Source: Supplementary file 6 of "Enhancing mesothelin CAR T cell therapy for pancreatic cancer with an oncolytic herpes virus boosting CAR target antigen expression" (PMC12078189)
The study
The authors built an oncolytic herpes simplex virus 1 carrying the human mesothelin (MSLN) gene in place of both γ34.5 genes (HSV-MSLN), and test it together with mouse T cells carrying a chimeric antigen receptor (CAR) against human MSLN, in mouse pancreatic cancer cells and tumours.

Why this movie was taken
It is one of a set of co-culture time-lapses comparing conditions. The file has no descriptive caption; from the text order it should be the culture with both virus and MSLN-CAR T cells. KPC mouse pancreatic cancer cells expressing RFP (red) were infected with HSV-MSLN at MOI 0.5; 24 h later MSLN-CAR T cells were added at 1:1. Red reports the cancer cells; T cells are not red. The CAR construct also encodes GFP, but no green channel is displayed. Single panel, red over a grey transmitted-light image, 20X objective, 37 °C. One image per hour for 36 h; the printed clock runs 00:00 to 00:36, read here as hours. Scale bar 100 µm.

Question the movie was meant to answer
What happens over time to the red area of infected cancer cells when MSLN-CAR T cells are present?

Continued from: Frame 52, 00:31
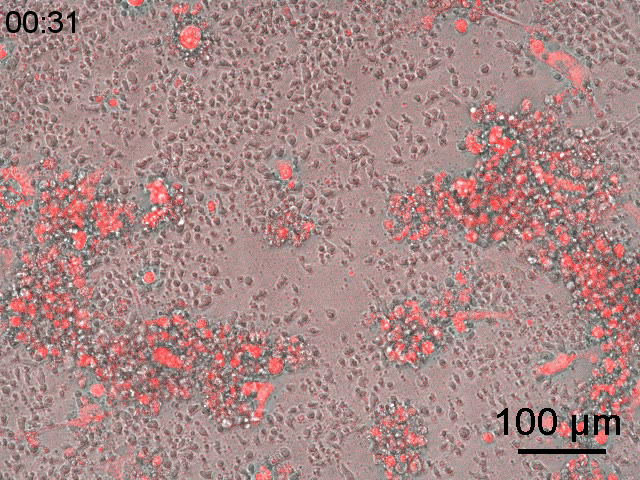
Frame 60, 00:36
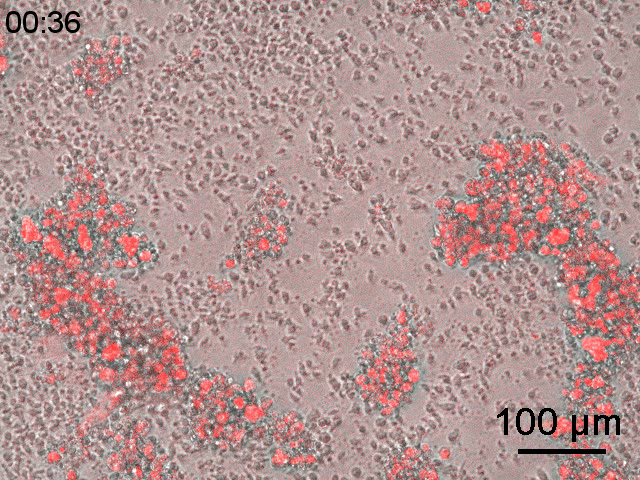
The last spread cancer cells are giving way, and what remains of the layer is contracting into thick, sharply bordered masses. On the right, the cell with a long process and the nearby spindle are no longer at their sites by 33 h. An elongated, weakly RFP-positive cell at the upper right lasts to about 34 h, then fades to a haze beside the mass. The right-hand mass has a blurred core at 33–34 h, as expected if cells pile up out of the focal plane. The left arc straightens into a band, then begins to split, so cohesion is also failing in places.

Probable T cells now lie across the central clearing, some in small knots, favouring redistribution over clear expansion.

By 36 h RFP area is down to roughly 40–50% of its starting level, but the masses stay bright and one faint strand persists at the lower left. Attachment is nearly lost, but some cells within the masses may still be alive. At the same hour the companion culture with CAR T cells alone has gained RFP area, and those with HSV-MSLN alone or with mock T cells have lost none overall and still hold a spread layer. Virus and CAR T cells together are thus needed for this clearance, as expected if the virus supplies the target; mesothelin itself remains unseen.

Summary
HSV-MSLN should make infected KPC cells display human mesothelin, giving CAR T cells a target, while the virus can also damage its host. Neither mesothelin nor CAR engagement is visible here. At 0 h, probable T cells already lie densely over a largely attached cancer-cell layer. From 2–4 h, strongly RFP-positive cells round up and fragment in separate patches. By 8–12 h death has reached the centre and lower right, although some cells keep their hold much longer. Blebbing, retraction and detachment fit apoptosis. Viral cytopathic effect could look similar, but infected companion cultures without CAR T cells do not break down in this way. From about 16 h, dying cells and remains gather into clumps, and by 18–21 h probable T cells occupy the widening clearings. Between 27 and 31 h islands merge into large masses, probably through contraction across remaining adhesions, helped by crawling T cells. The last clearly spread cells are lost around 33–34 h. By 36 h little attached cancer layer is evident, but RFP-bright masses remain, and some cells in them may be alive.

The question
RFP-positive area falls greatly, but late and unevenly. It holds or rises slightly to about 5 h, is back near its starting level at 8 h, and falls clearly from about 13 h. It is down by roughly a quarter at 18 h, by nearly half at 26 h and by about 55–63% at 36 h, depending on how bright a pixel must be to count. The comparison of 0, 18 and 36 h shows this best. Packing and detachment shrink area without lysis, and focus changes at 6, 17 and 29 h alter apparent brightness, so area is not a count of dead cells.

The companion movies, labelled in the authors' combined video, say what is needed for the loss. Over the same 36 h, RFP area rises in untreated cells and with CAR T cells alone. With HSV-MSLN alone or with mock T cells it rises until about 22–23 h, then slips back, ending at or above its starting level with a spread layer. Only virus plus MSLN-CAR T cells clears the field. That supports CAR T-cell killing of cells the virus has made visible, with a possible late viral contribution. Each condition is one field, this field began with the least RFP or nearly so, and contrast differs between movies.

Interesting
First, dying cells coalesce into masses, with clumps moving in different directions at 27–31 h while the field as a whole does not drift. This could mean that residual junctions and contractility, or T-cell traction, pull remains together. Compact RFP-positive clumps also form with virus and mock T cells, so part of the clumping may not need CAR killing. I am confident of the coalescence, less so of its cause. ROCK or myosin inhibitors and faster imaging would test it.

Second, death begins in separate patches, and some neighbours survive for many hours, yet nearly the whole layer is lost although only about 40% of cells would be infected in the first round. This could reflect local viral spread, uneven mesothelin display and bystander killing. The patchiness is clear, its cause a guess. A virus-encoded reporter with live mesothelin staining, a caspase dye and the GFP channel could show whether infection and T-cell contact predict time of death.

Third, an RFP-positive cell left of centre surrounded a hollow from about 12 h, held dark bodies in a changing cavity at 16–18 h (frame 18 h) and was gone by 19 h; similar rings appeared later. A ring-shaped cell is also seen with virus and mock T cells, so it need not be a step in CAR killing. Vacuoles, engulfed T cells or virus-induced fusion are possible; confidence is low. Confocal imaging with membrane, nuclear and T-cell labels would distinguish them.

